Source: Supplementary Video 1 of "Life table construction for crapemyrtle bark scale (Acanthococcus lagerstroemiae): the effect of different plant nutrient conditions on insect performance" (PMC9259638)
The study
The authors rear individual crapemyrtle bark scales, a sap-feeding insect pest, on small rooted crapemyrtle cuttings (Lagerstroemia fauriei 'Fantasy') in petri dishes at 25 °C. The agar contains water only or one of two levels of plant nutrient salts. They check each insect daily under a stereomicroscope to record its stages, survival and egg laying.

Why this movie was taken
It is part of the basic description of the life cycle, in which nymphal stages are told apart by molts. It shows one first-instar nymph (N1) around its molt; the sex is not given. It is a single colour view without fluorescent markers, so colours are those of the insect and its surroundings. The authors' photographs used an Olympus SZX7 stereomicroscope with a colour camera; the set-up for this movie is not stated separately. Nutrient condition, frame interval and scale are not given, and there is no printed clock or scale bar. Many frames are repeats (about 465 distinct of 4179).

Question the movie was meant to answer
What can be seen of the nymph's body surface, shape, movement and position during a molt, and what happens to the old skin?

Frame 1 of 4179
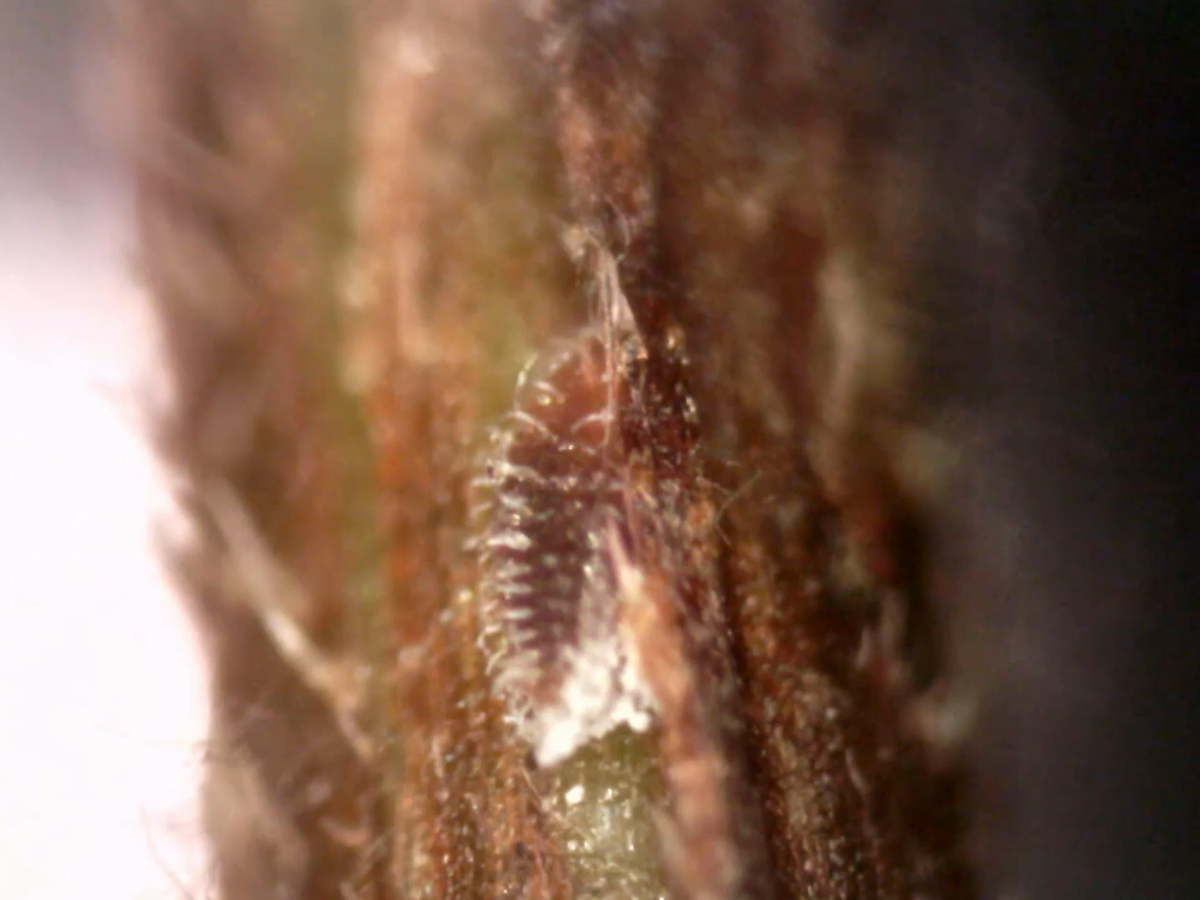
A first-instar crapemyrtle bark scale sits lodged along a crevice in the bark of its host stem, a typical feeding site for this sap-sucker. In related scale insects, thread-like stylets run from the mouthparts on the underside into the plant; here they are hidden. The segmented body is purplish to reddish, and pale, spine-like wax-coated setae fringe its margin and stand in rows across the back, one set per segment. Epidermal glands make the wax, which probably limits water loss and sticky honeydew fouling.

The cuticle cannot grow much, so the nymph must molt. In insects generally, ecdysteroid hormone makes the epidermis detach from the old cuticle and secrete a new one beneath it; the insect then splits the old skin and works free by muscle contraction and blood pressure. The movie asks how that escape looks and where the skin goes.

For now the segments and spines are clear, and no split is visible. A white, crumpled mass caps one end, probably the rear, since the opposite end is rounded and redder like a head. It could be secreted wax or old skin already gathering there, so a single frame cannot tell whether shedding has begun; movement of that mass should decide.

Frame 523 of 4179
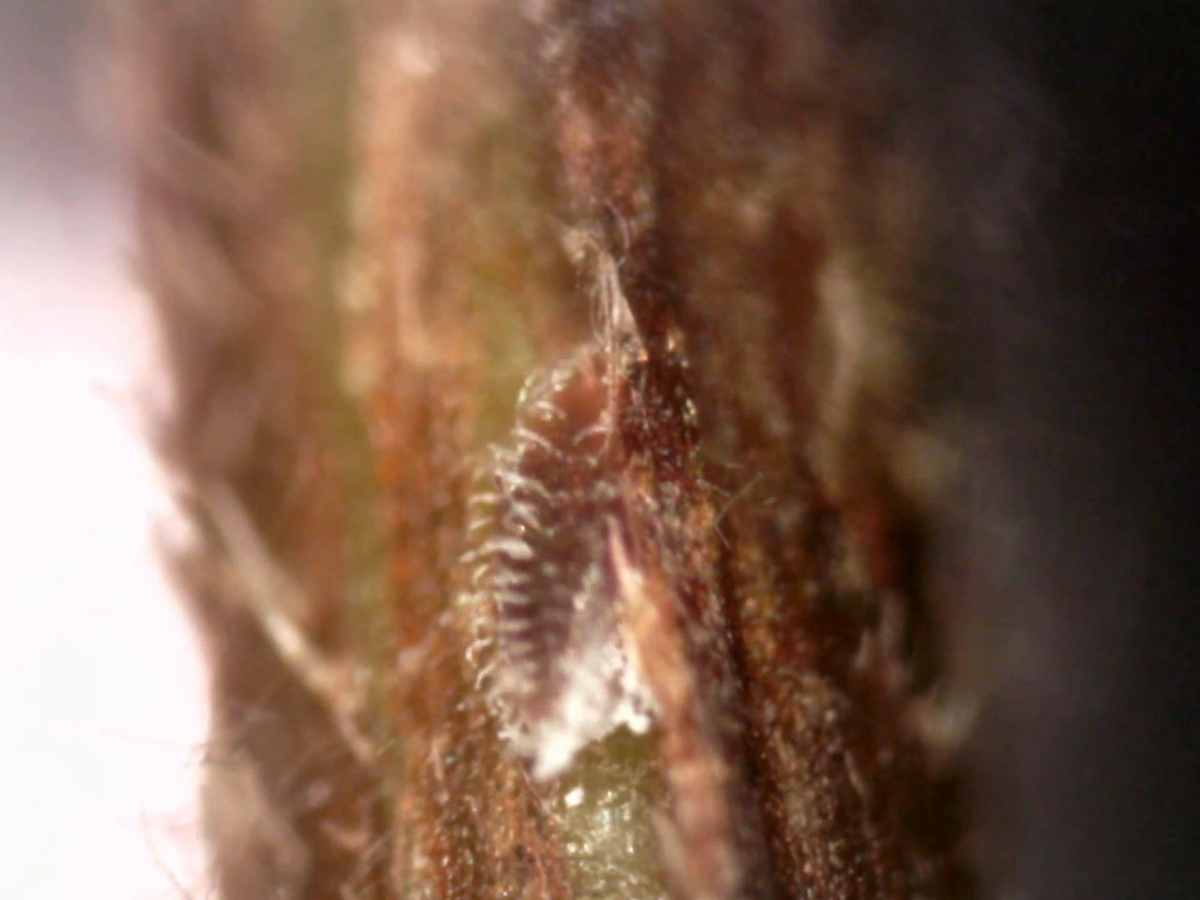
The nymph is actively working its body against the bark, with no open split in the skin yet. After a quiet start, from about frame 300 it repeatedly swings its rear sideways away from the bark ridge and back. At least four strokes are large, and the tip often blurs at full swing, as if lifted off the bark. Body-wall muscles pushing on the blood-filled cavity probably drive this rocking. In other insects, similar movements before ecdysis loosen the old cuticle from the new one. A companion film of this species, captioned as a second instar retracting its stylets, also shows the rear lifting and shifting, so the nymph could equally be freeing its mouthparts.

The swings also test the white mass. One part travels with the rear while another stays against the ridge, opening a gap that closes each time the body returns. So the mass is not one firm cap: some is carried by the insect and some rests on the bark or ridge. That fits crumbly wax or already loosened skin, and does not yet separate them. The segmental rows of spines stay in order, so no skin is visibly sliding over the back.

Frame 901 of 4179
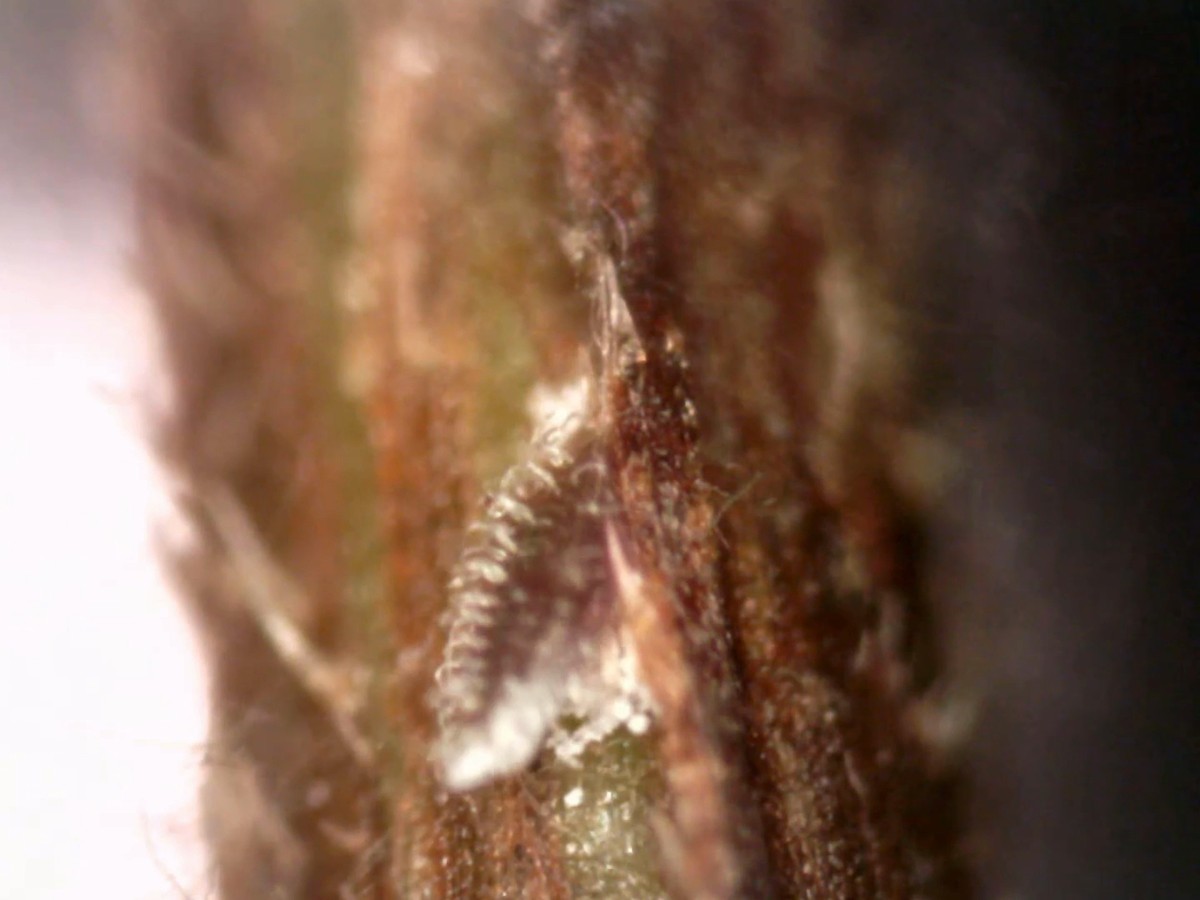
The nymph keeps rocking and now also backs along the crevice, uncovering a pale pad beyond its rounded, redder end. The swings hardly stop: at least five large outward strokes occur, with smaller ones between them. The pad is glimpsed around frame 640, shows steadily from about frame 800 and keeps enlarging, by which time the rounded end has drawn back by very roughly a fifth of the body length.

The foremost setae and the spine rows retreat together, in unchanged order. The whole skin-covered insect is therefore moving, and nothing here shows it leaving its skin. The pad is more likely wax that had been covered by the settled insect than shed cuticle. In the companion film of a second instar retracting its stylets, the insect likewise backs off a white patch, so this nymph may be pulling its mouthparts from the bark before it molts; they are hidden, and loosening of the old cuticle could also be under way.

The white mass at the other end again partly travels with the body and partly clings to the ridge, which favours loose wax there. No split is visible.

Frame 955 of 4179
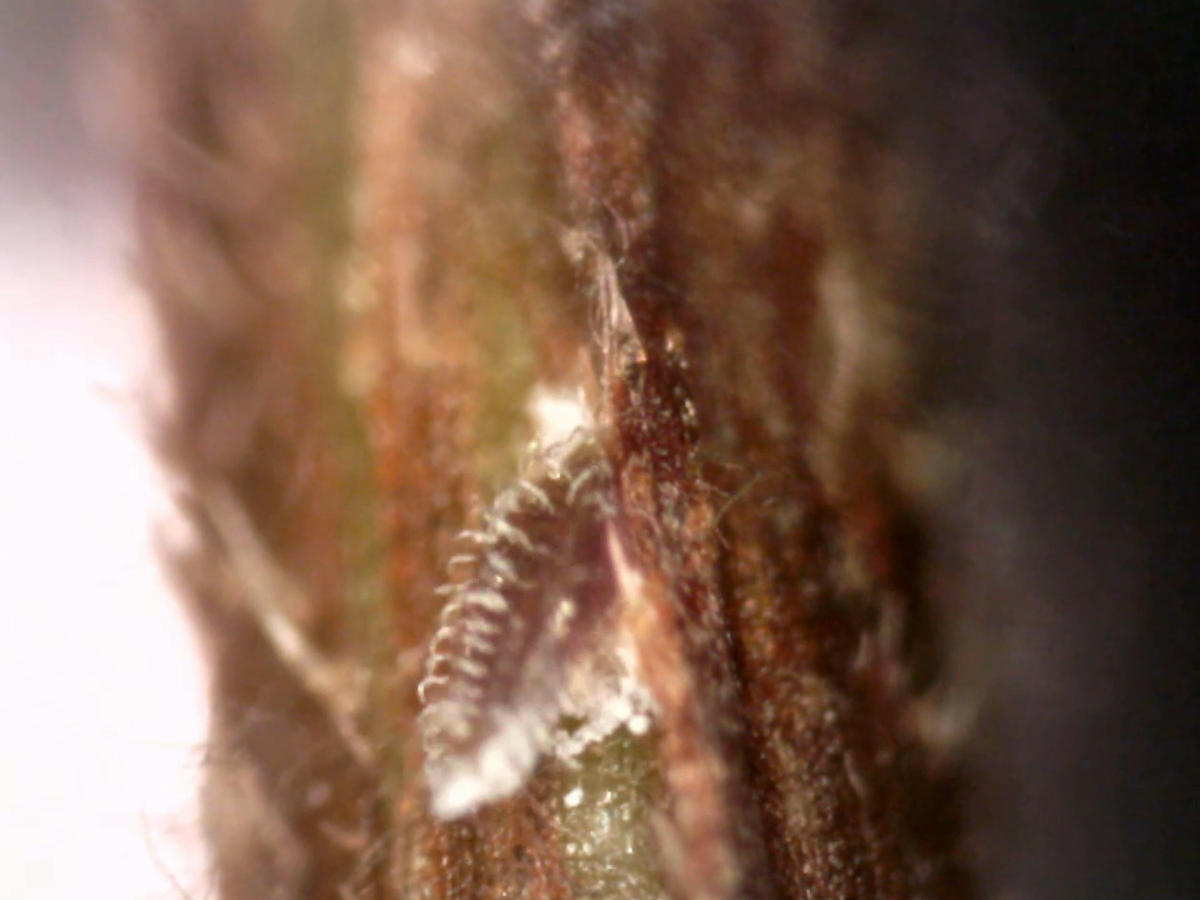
The nymph swings and slips farther back from the pale pad at its rounded end, still moving as one piece inside its spiny skin. The free end first presses slightly toward the ridge, then sweeps far outward and swings most of the way back. The body does not fully reset: it ends shifted away from the pad, which stays at the ridge, more compact and more exposed. Bending probably comes from uneven contraction of body-wall muscles on the two sides, with the front end as pivot. Each swing could loosen the old cuticle from the new one or ease the stylets out of the bark, and the view does not separate these.

At full swing, the white mass on the free end resolves into a row of separate tufts along the margin. That part is therefore better read as wax-coated setae than crumpled skin, while the crumbs left on the bark look like shed wax. The setae keep their order up to the rounded end, so no skin has slipped, and no split is visible.

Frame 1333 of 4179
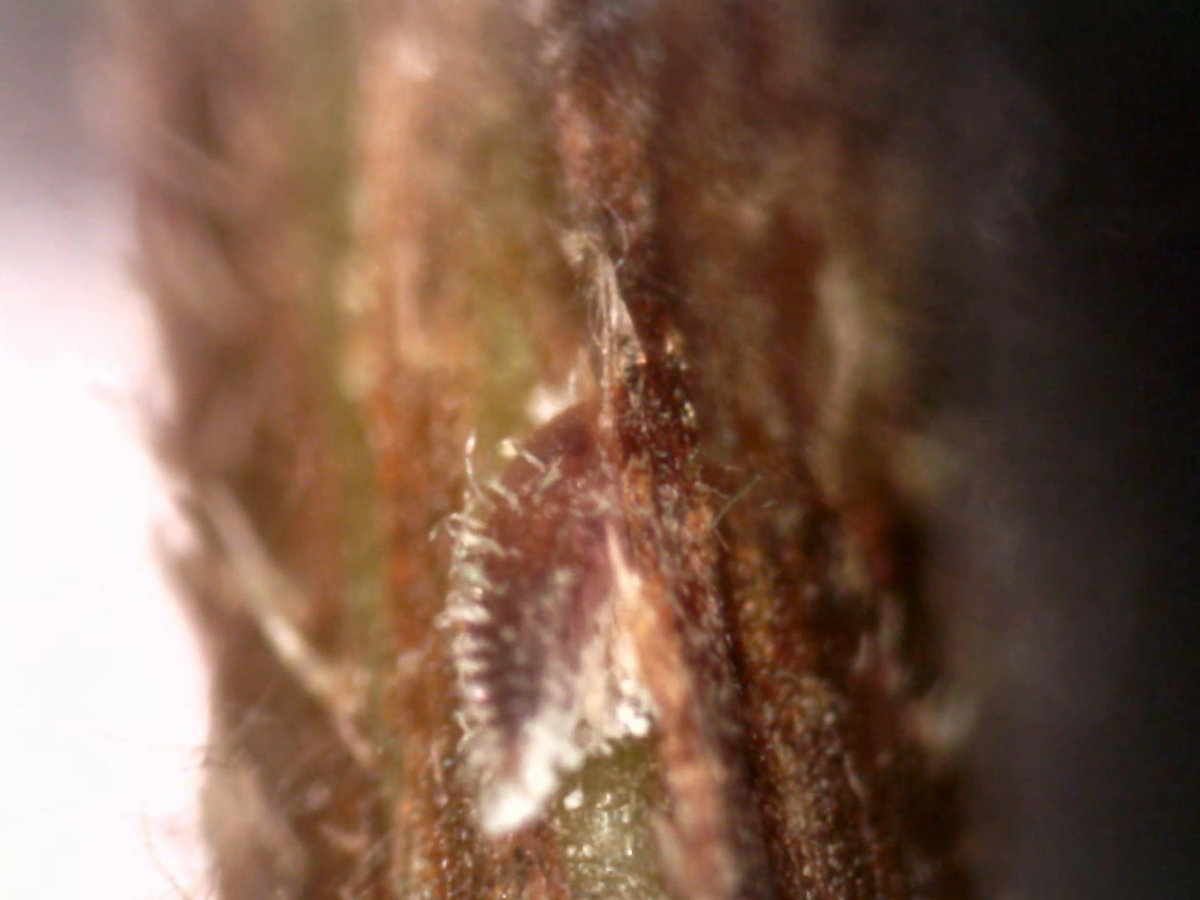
The nymph now appears to be pushing its front end out of the old skin, the strongest sign of ecdysis so far. The rocking dies down first: from about frame 1010 the body lies almost quiet for some 200 frames, while its free end drifts slowly outward by about a fifth of the body length. Only as the free end then returns toward the ridge does a smooth reddish dome appear, from about frame 1245. It emerges beyond the foremost setae on the ridge side and broadens until it covers most of the white pad. The setae there and the waxy opposite tip do not advance with it, so this is not simply the whole body sliding forward. The foremost setae splay apart around a wide, nearly bare surface.

That bare surface is probably new cuticle, still soft and not yet waxed, driven forward by blood pressure as body-wall muscles contract behind it. The calm beforehand may be a rest before emergence. Strong stretching of the old front cuticle could look similar, because no torn edge is resolved. Emergence here supports this rounded end as the head, with the pad lying ahead of the insect as wax.

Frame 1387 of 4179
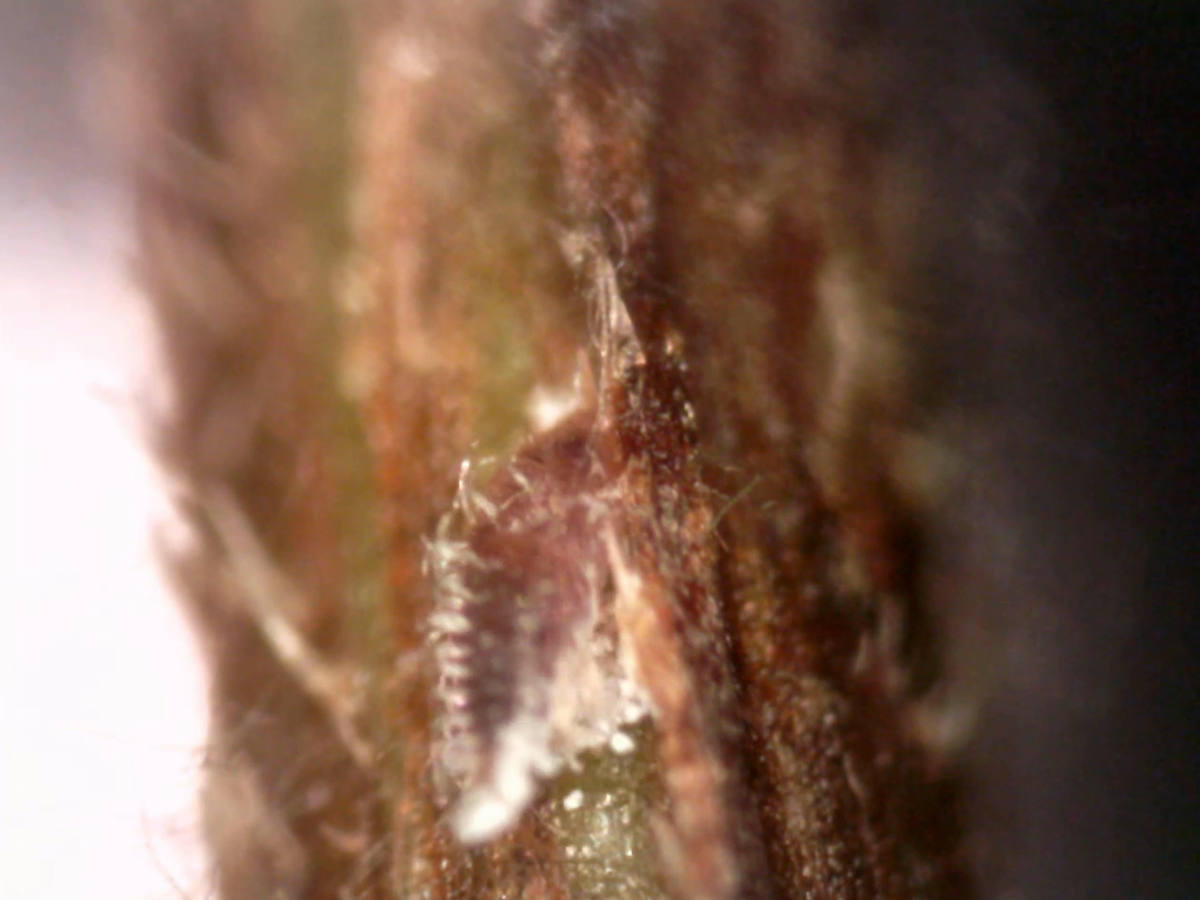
The nymph appears to be holding its new front end in place while the old, spine-bearing skin begins to slip back from it. The smooth dome stays lodged in the crevice, drawing back only slightly from the white pad, while the foremost setae shift rearward and the waxy tip swings outward, most of it in a late, quick movement. A pale, crumpled line now crosses the back just behind the dome, level with those setae. It comes and goes with earlier small movements, then sharpens, so it is probably the edge of the split old cuticle, or else a deep fold being stretched.

The dome probably acts as a wedge or anchor, so body-wall contractions and blood pressure can work against it. A gap also opens between the flank and the bark ridge as the body swings, which may free the skin on that side. The setal rows still keep their order, so the skin seems to move as one sheet, not yet wrinkling over the rear.

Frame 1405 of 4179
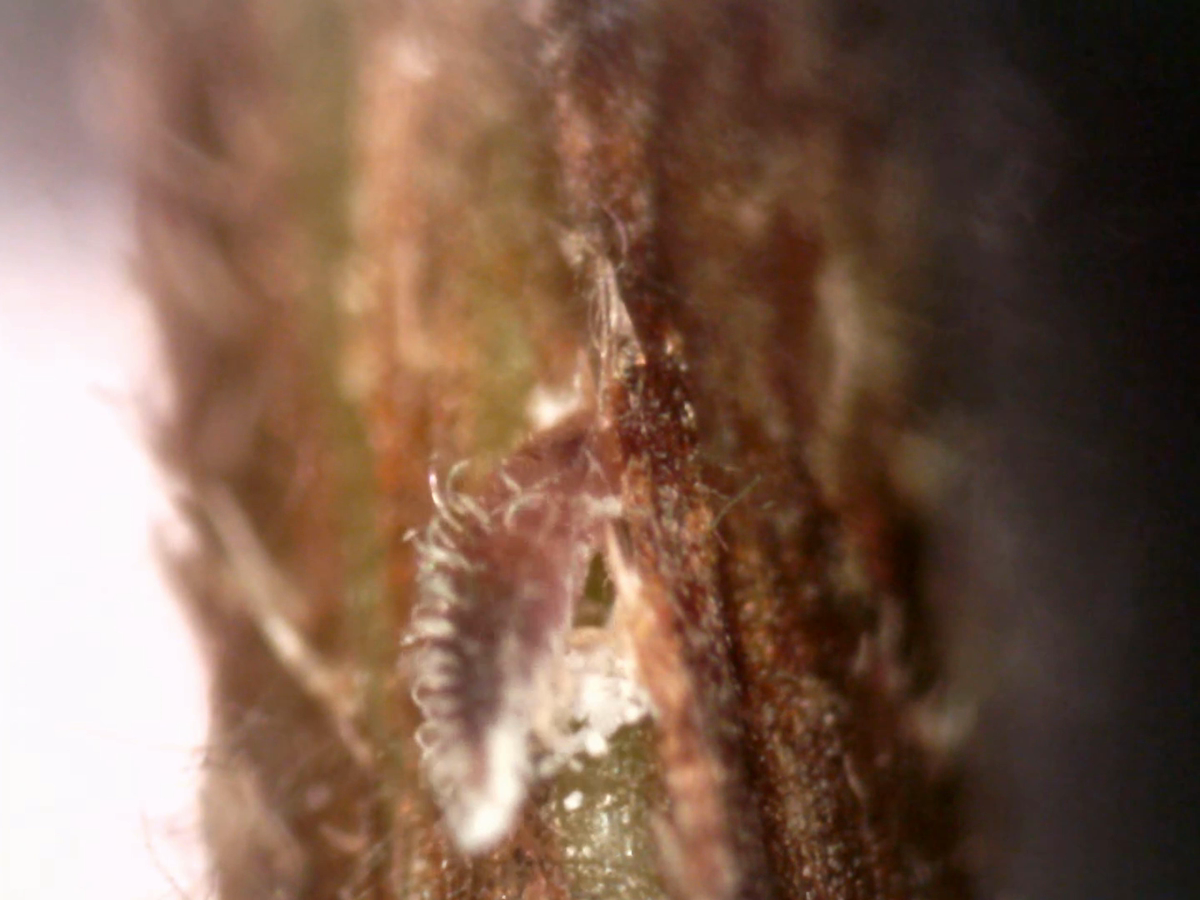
The nymph is bowing its body away from the bark ridge while its front end stays wedged in the crevice, so the old skin is probably being strained around that anchor. The flank moves outward steadily, and a slit beside the ridge widens into an open gap. The waxy tip moves much less than the mid-body, so this is bending and perhaps some rolling rather than a simple swing of the rear. The marginal setae separate and show their curled shapes, which fits the flank turning. Uneven contraction of body-wall muscles is the likely cause.

The white, crumbly material mostly stays by the ridge as the flank leaves it, still meeting the body near the rear, which again favours wax. The dome barely moves, and the pale line behind it neither opens nor travels rearward. The setae beside it keep nearly the same place, while only the outer ones shift with the flank. Skin slippage, suggested at frame 1387, therefore remains unproven: bending alone could explain this interval.

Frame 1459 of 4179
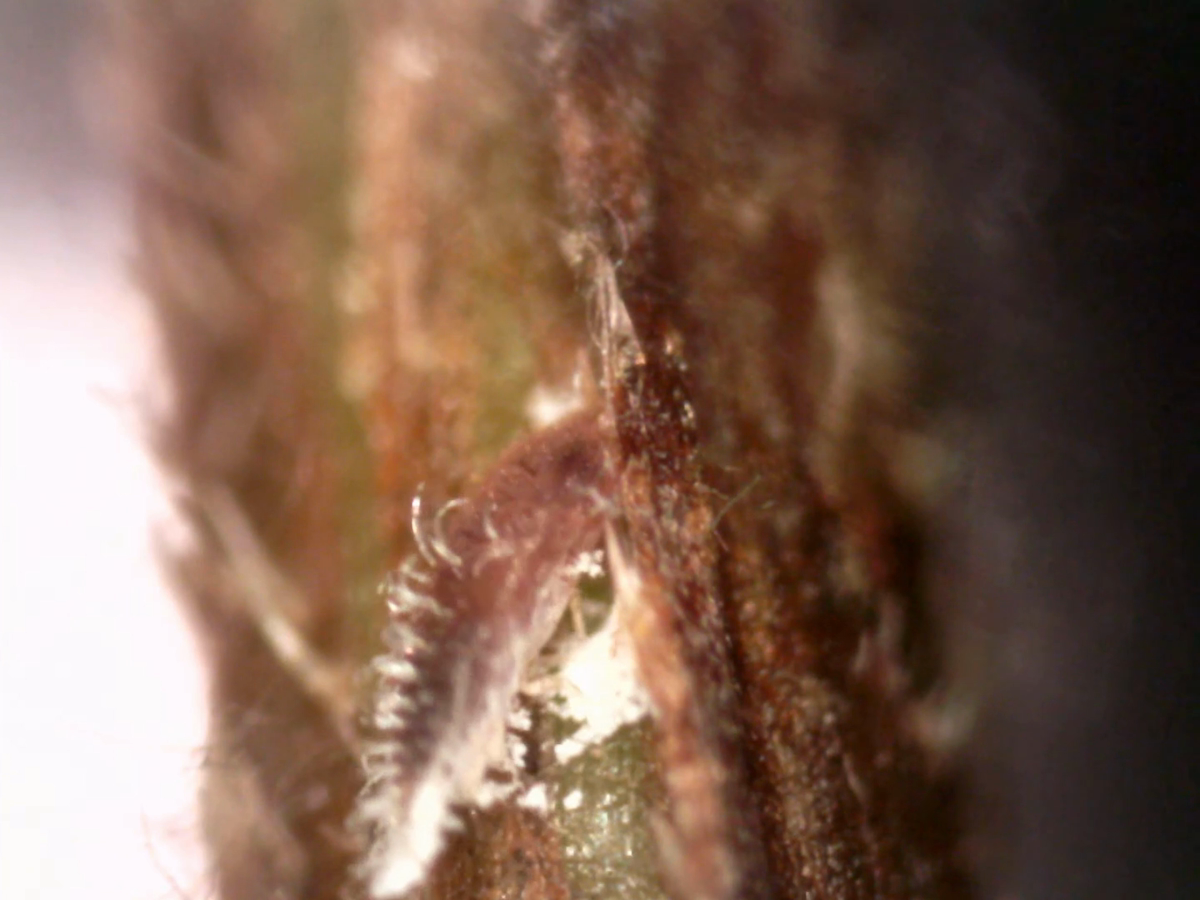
The nymph is drawing its spine-bearing body rearward while its front end stays lodged in the crevice, so slippage of the old skin again looks more likely than bending alone. The foremost setae move back from the anchored dome, and the smooth, reddish surface between them lengthens. The spine-covered part keeps about the same length as its waxy tip moves outward and rearward, so most of the lengthening is at the front. Body-wall contractions and blood pressure are probably extruding soft new cuticle there. The pale line has become an oblique streak running from the foremost setae toward a clot of wax on the ridge-side flank. The clot shifts rearward as the setae do, so the streak may be the old skin's leading edge; no free edge is resolved, and a stretched fold remains possible.

As the flank peels farther from the ridge, the white mass divides. Most stays on the bark, while a ragged row of tufts travels with the newly exposed margin, supporting shed wax plus wax-coated setae. Slender brownish appendages, probably the first instar's legs, come into view beneath the flank. The setae keep their order, so any skin moving back is still uncrumpled.

